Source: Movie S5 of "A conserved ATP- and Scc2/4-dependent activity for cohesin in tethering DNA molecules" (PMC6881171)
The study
The authors purify cohesin, a ring-shaped protein complex needed for sister chromatid cohesion, and its loader Scc2-Scc4 from budding yeast. They use DNA curtains and optical tweezers to test how these proteins act on DNA. There are no cells in this movie.

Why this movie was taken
It is one of two movies (S4 and S5) of the same type of experiment in a quadruple-trap optical tweezer. Two λ-DNA molecules (48.5 kb, about 16 µm each) are held by four trapped beads: DNA1 between beads 1 and 2, DNA2 between beads 3 and 4. Beforehand, the DNAs were crossed, touched together, incubated with 1 nM cohesin, 2.5 nM Scc2-Scc4 and 1 mM ATP (60 s, 50 mM NaCl), then returned to a parallel layout. Imaging is confocal, in 300 mM NaCl with SYTOX Orange, which stains DNA (shown green); the beads also appear as bright rings. Cohesin is not labelled. Beads 3 and 4 are moved together along the x axis by the experimenter. Bead numbers, time and scale bar are not printed; beads are 4.42 µm in diameter. Frame interval is not stated.

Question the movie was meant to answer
How do the two DNA molecules, and any contact between them, respond when one pair of beads is moved relative to the other?

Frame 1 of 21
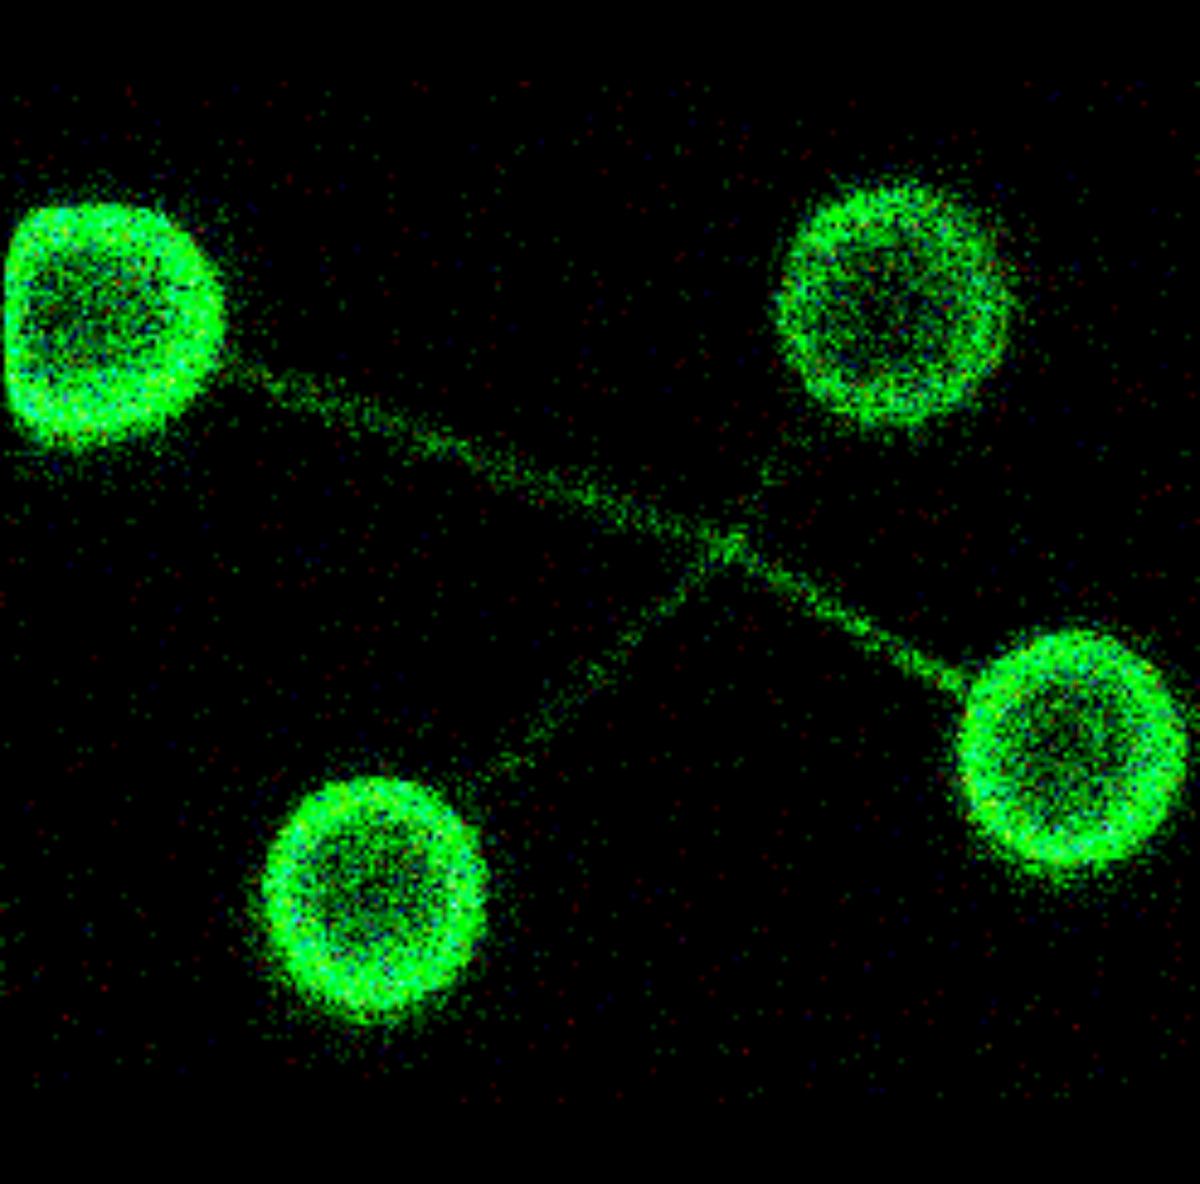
This is a purified system: two λ-DNA molecules, each held at its ends by trapped beads, previously brought together with cohesin, Scc2-Scc4 and ATP. In other work, the loader helps cohesin use ATP to load onto DNA, and rings that entrap DNA topologically can resist high salt; in cells, cohesin holds sister chromatids together. The 300 mM NaCl here should weaken mostly electrostatic contacts. Moving one bead pair will test whether a link between the DNAs holds, slides along either molecule, or breaks under load.

At the start, the DNAs meet at one point, nearer the upper right bead than the upper left. If the molecules have returned to the parallel layout, the upper pair of beads holds one DNA and the lower pair the other, and each is drawn into a V toward its partner. Unlinked parallel DNAs would not normally converge like this, so the shape fits a bridge carrying tension. The bead-to-bead paths, roughly 13 and 12 µm, fit within λ-DNA's 16 µm. The junction is probably cohesin-mediated, but cohesin is unlabelled, so SYTOX Orange cannot identify the linker, count its complexes or exclude DNA entanglement. One frame also cannot show whether the contact is fixed or mobile.

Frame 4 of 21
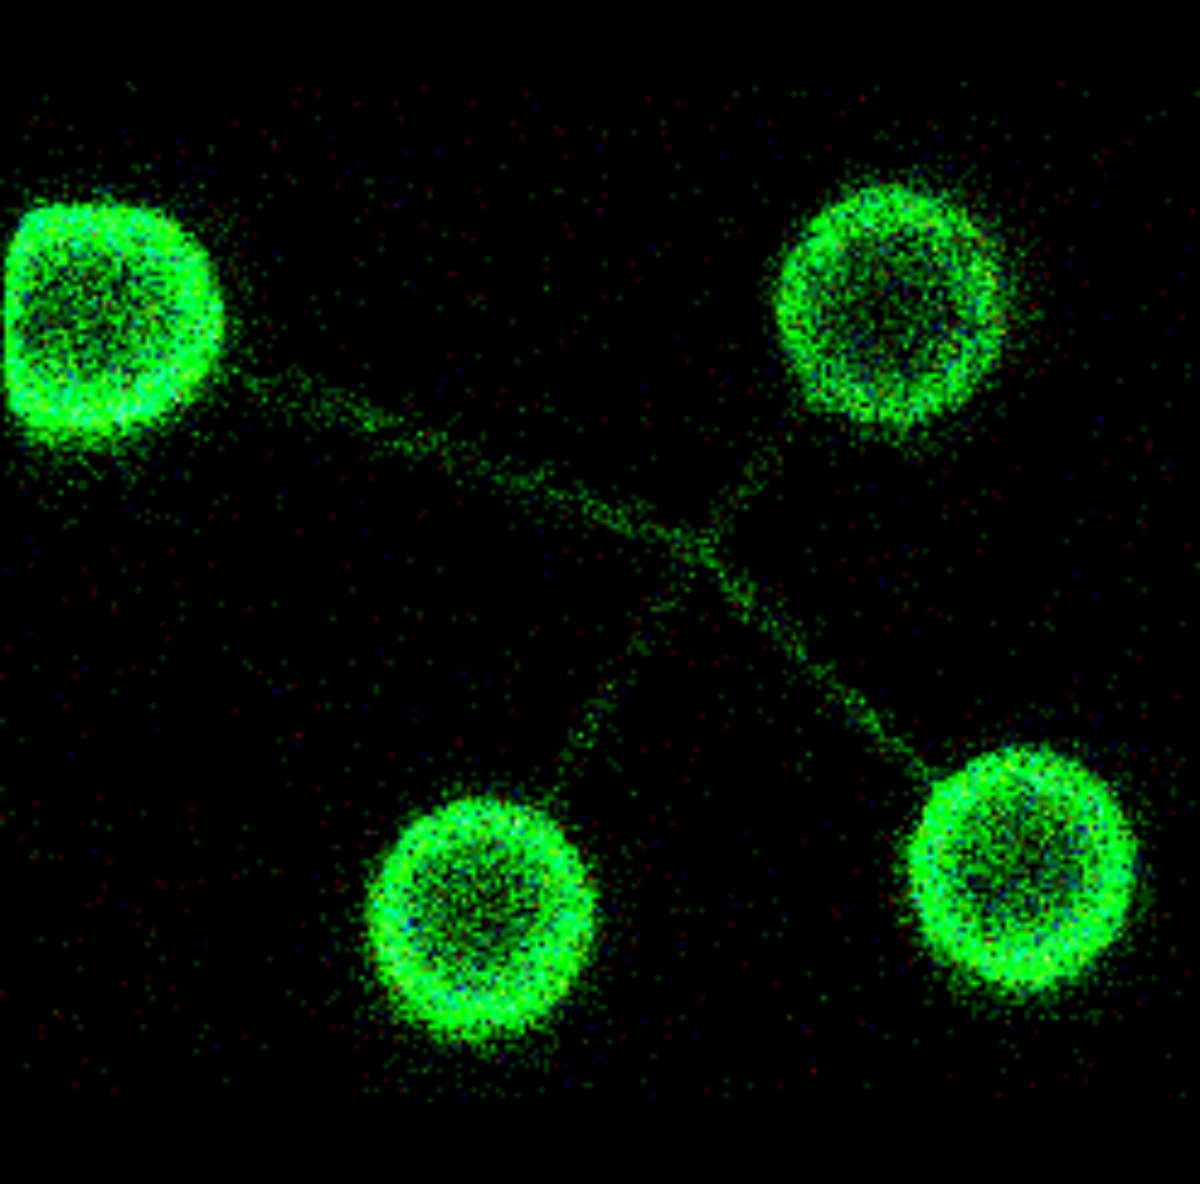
The contact between the two DNAs survives as its geometry changes. The lower beads do not yet move as a rigid pair: the left one shifts inward by about 2 µm, while the right one moves about 2.2 µm away from the upper pair and 0.8 µm inward. This looks like repositioning, which brings the lower pair nearly level with the upper pair, rather than the joint x-axis test.

If the lower beads hold one DNA, its left arm shortens by roughly 1.3 µm and its right arm lengthens by about 1 µm, so its total path stays near 12 µm, while the junction itself shifts only about 0.5 µm leftward. DNA may be passing through a mobile link, but a fixed link could give the same result if one arm relaxed and the other stretched, since both have spare contour length. The sharper bends in the lower DNA do suggest that the contact transmits force in 300 mM NaCl. Cohesin is the probable linker, but bead pairing and entanglement remain unresolved.

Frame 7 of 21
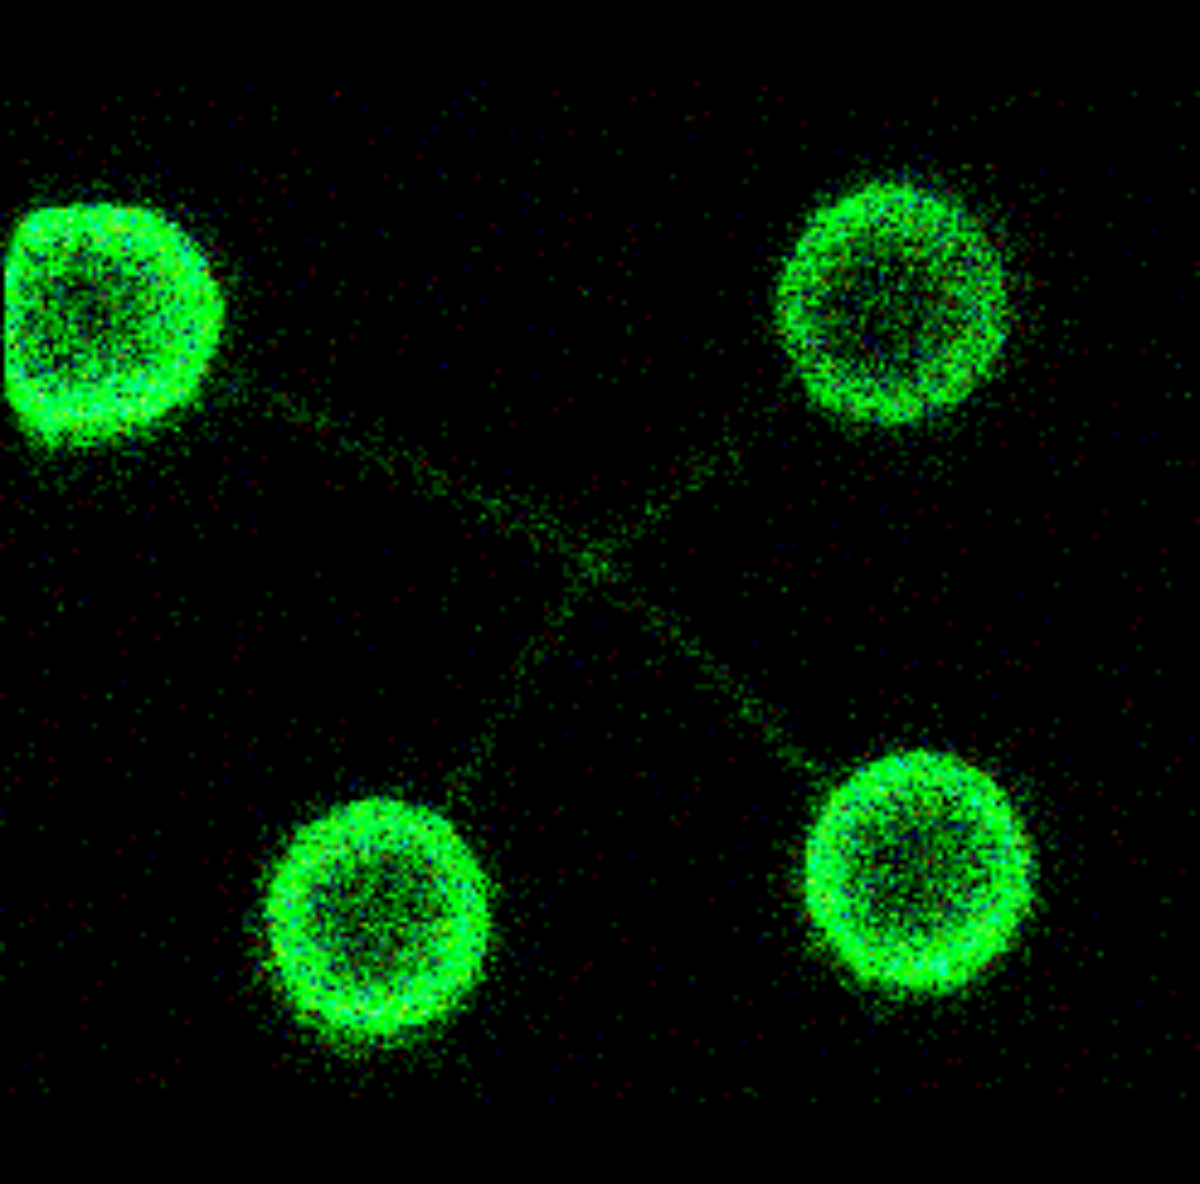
The link between the DNAs now travels with one molecule and appears to slide along the other. The lower beads move together, shifting about 2 µm leftward while the upper pair stays put, and this supports assigning one DNA to each pair. The junction follows by almost the same distance. The lower DNA's arms change by less than about 0.5 µm, so the link keeps its place on that molecule. On the upper DNA, the left arm shortens by about 1.7 µm and the right arm lengthens by about 1.5 µm, leaving the total path near 13 µm.

A cohesin ring enclosing the upper DNA would probably move this way, keeping the molecules together while DNA passes through. The pull of the upper arms now nearly opposes that of the lower arms, whereas in frame 4 their pulls were less well aligned and drew the junction leftward; part of this step may therefore be the link settling toward balance. A fixed link remains possible because the arms are not at full contour length, though the right arm would have needed considerable slack earlier, yet it looked straight. Entangled DNA could also slip like this, and a return sweep would be a useful test.

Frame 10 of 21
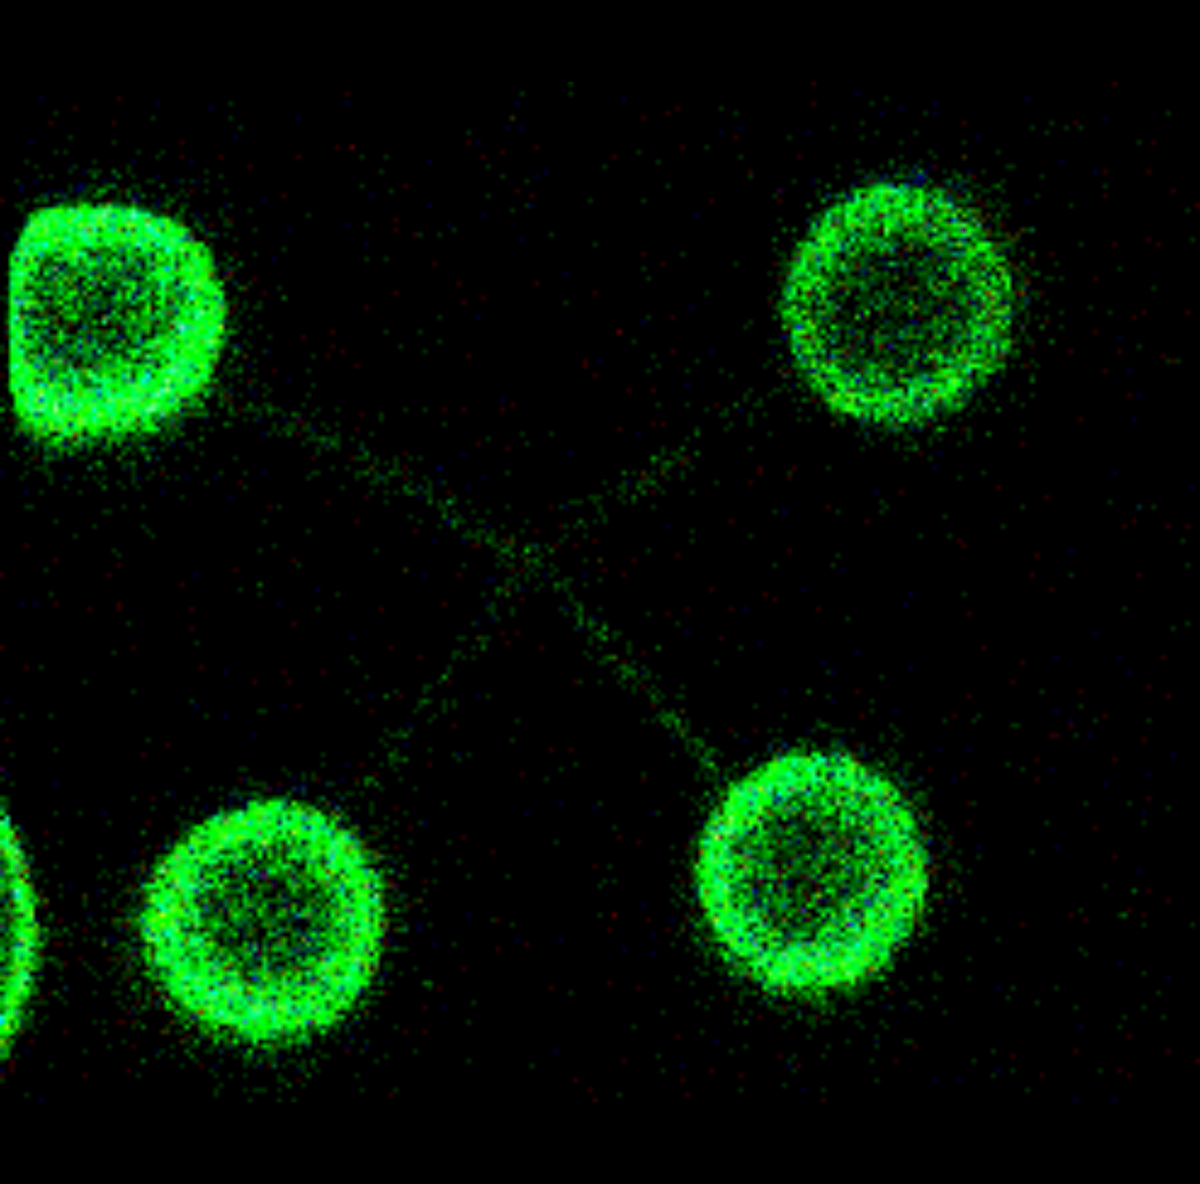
The contact between the two DNAs is still carried along with the moving molecule, but now only part of the way. The lower beads advance about 2 µm farther left and the junction follows by about 1.2 µm. Unlike in the previous step, the link no longer keeps its place on the lower DNA.

On the upper DNA, the left arm shortens and the right arm lengthens by about 1 µm. On the lower DNA, the left arm gains and the right arm loses about half a micron, and both total paths barely change. This fits DNA passing through the link on both molecules, as expected if cohesin probably encircles each loosely. Four elastic arms around a fixed link could also share the displacement, but the upper right arm is now about 1.7 times its length in frame 4 without the link breaking, which favours sliding. Entanglement remains possible, and there has been no return sweep yet.

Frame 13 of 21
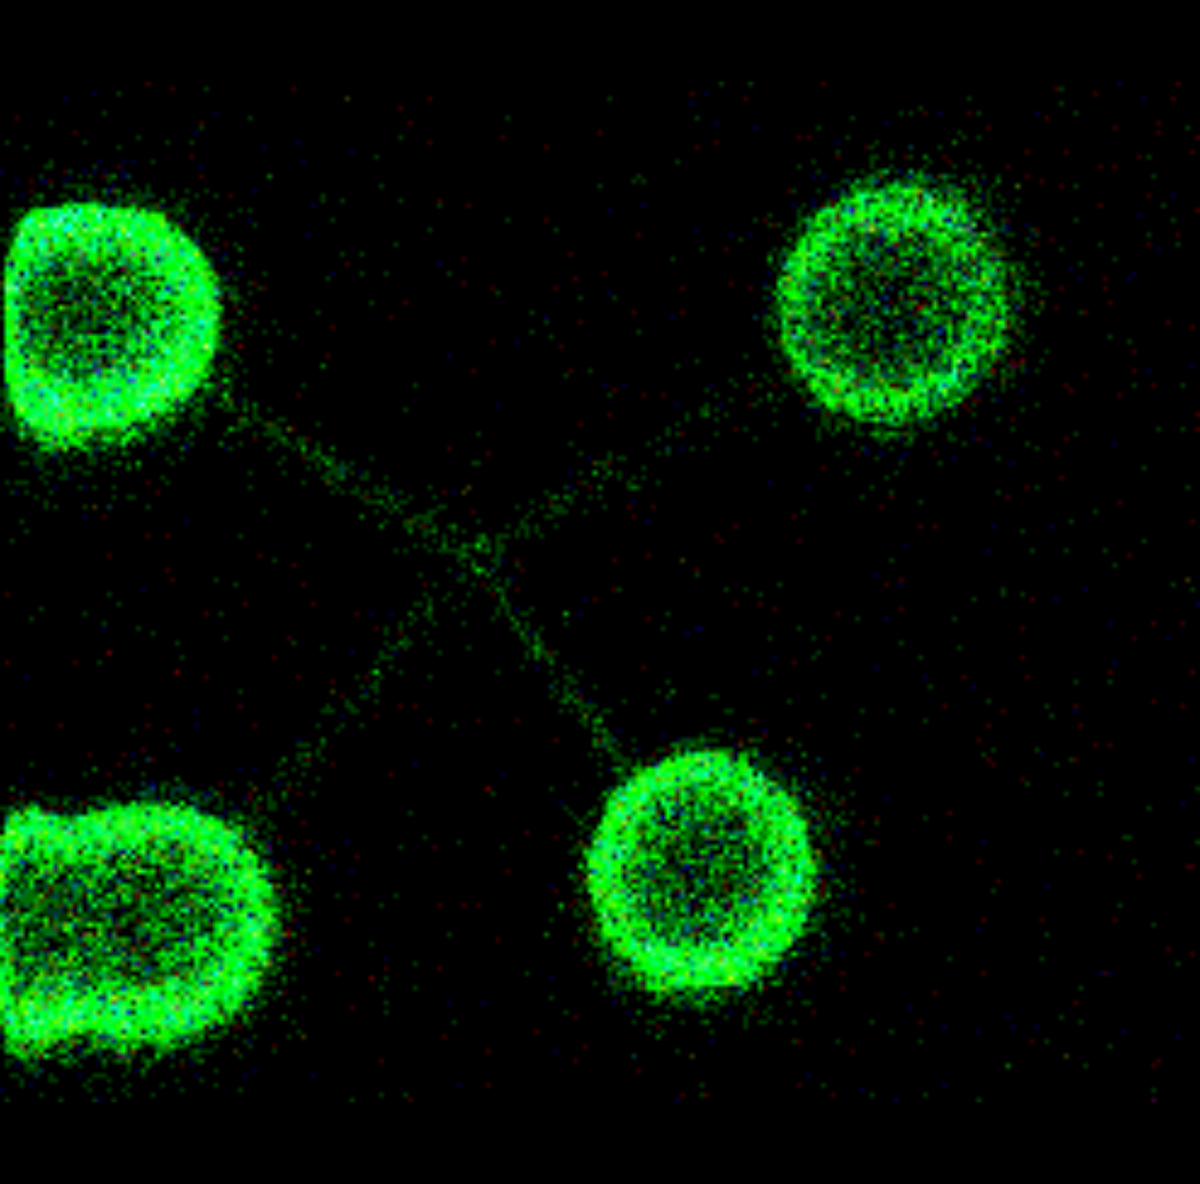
The link between the DNAs holds and keeps sharing the motion between both molecules. The lower beads move about another 2 µm left at constant spacing, and the junction follows by slightly more than half as far. On the upper DNA, roughly 1 µm of length passes from the left arm to the right; on the lower DNA, a smaller amount, about 0.5 µm, passes from right to left. Each bead-to-bead path stays nearly constant.

Such reciprocal exchange is expected if DNA threads through a loose cohesin ring or rings, with little friction on either strand. The upper arms now leave the junction at nearly matching angles, which would fit similar tension on its two sides. A link clamped to both DNAs would instead progressively tighten some arms and slacken others, and no arm looks obviously slack. Other work found that a single cohesin pulled along DNA slides almost freely yet resists being pulled off sideways (PMC11377297). Still, force is unmeasured here, and crossed DNAs hooked around each other could slip the same way. The junction has neither broken nor been swept back.

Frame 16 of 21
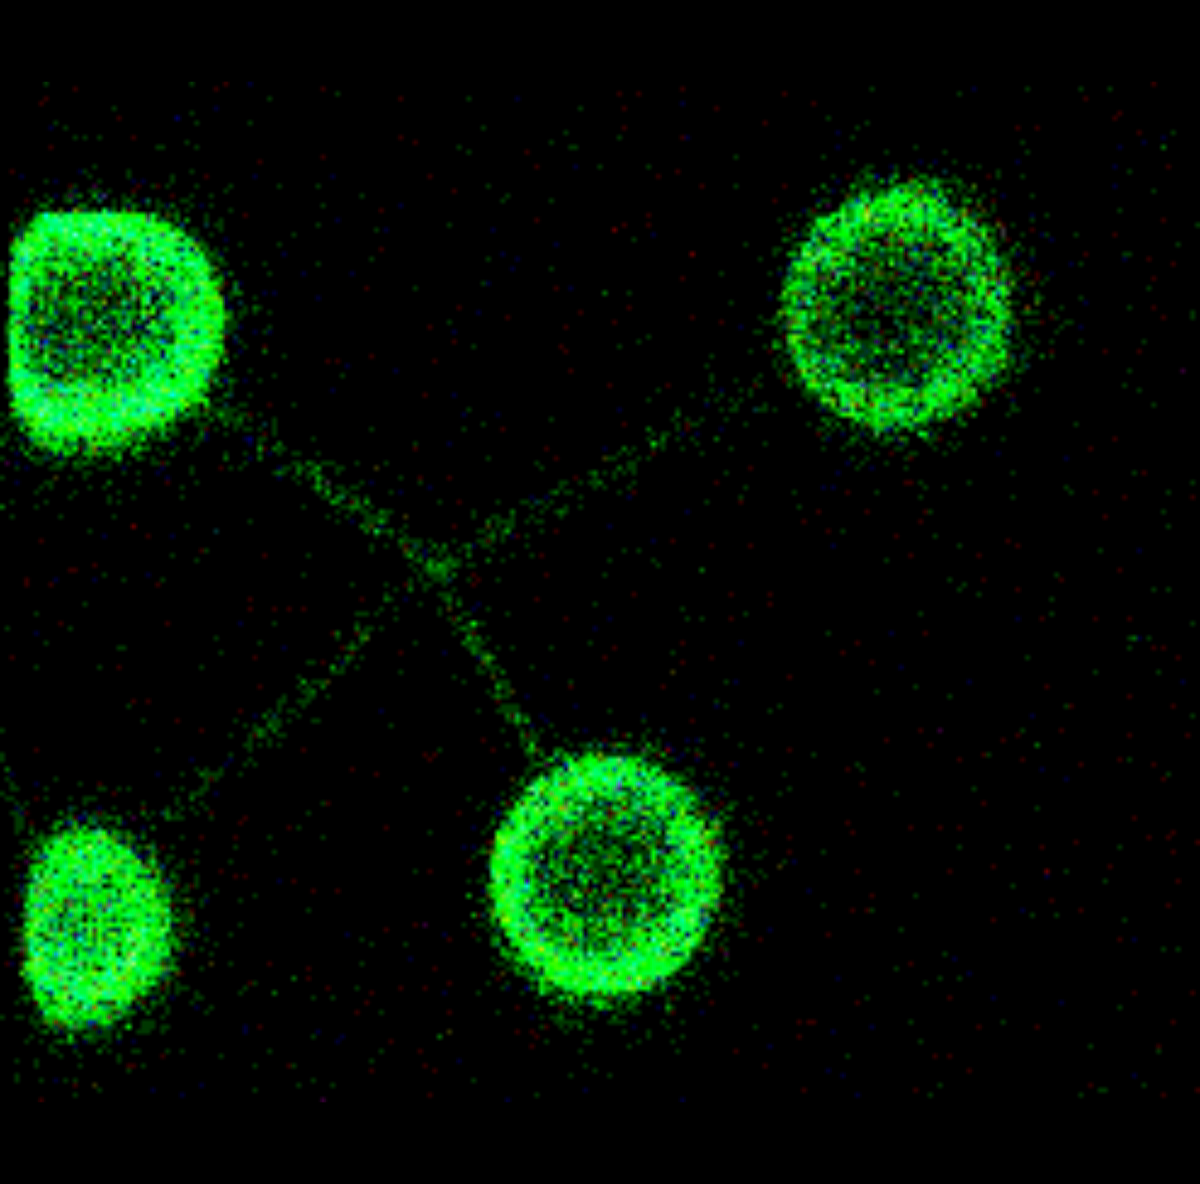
The link between the two DNAs keeps sliding without letting go, but it now lags the moving molecule. The lower bead pair advances about 1.8 µm farther left while the upper pair stays put, and the junction follows by only about 0.6 µm, roughly a third as far. The upper DNA passes roughly 0.5–0.7 µm from its left arm to its right; the lower DNA passes a similar or slightly larger length, about 0.7 µm, the other way, though its left bead sits at the distorting edge of the scan. Both total paths barely change, near 13 and 12 µm. The lag could mean some drag on the upper DNA, or a thermal excursion of the link caught in one scan.

The case against a link fixed on the upper DNA is now stronger. Its left arm was probably close to 10 µm near frame 4, and its right arm now spans almost 8 µm. A fixed link would need both lengths, about 17–18 µm, more than λ-DNA's 16 µm, although measurement error and dye-induced lengthening narrow the margin. Cohesin probably holds both DNAs topologically while letting each thread through, but hooked DNAs could also slide.

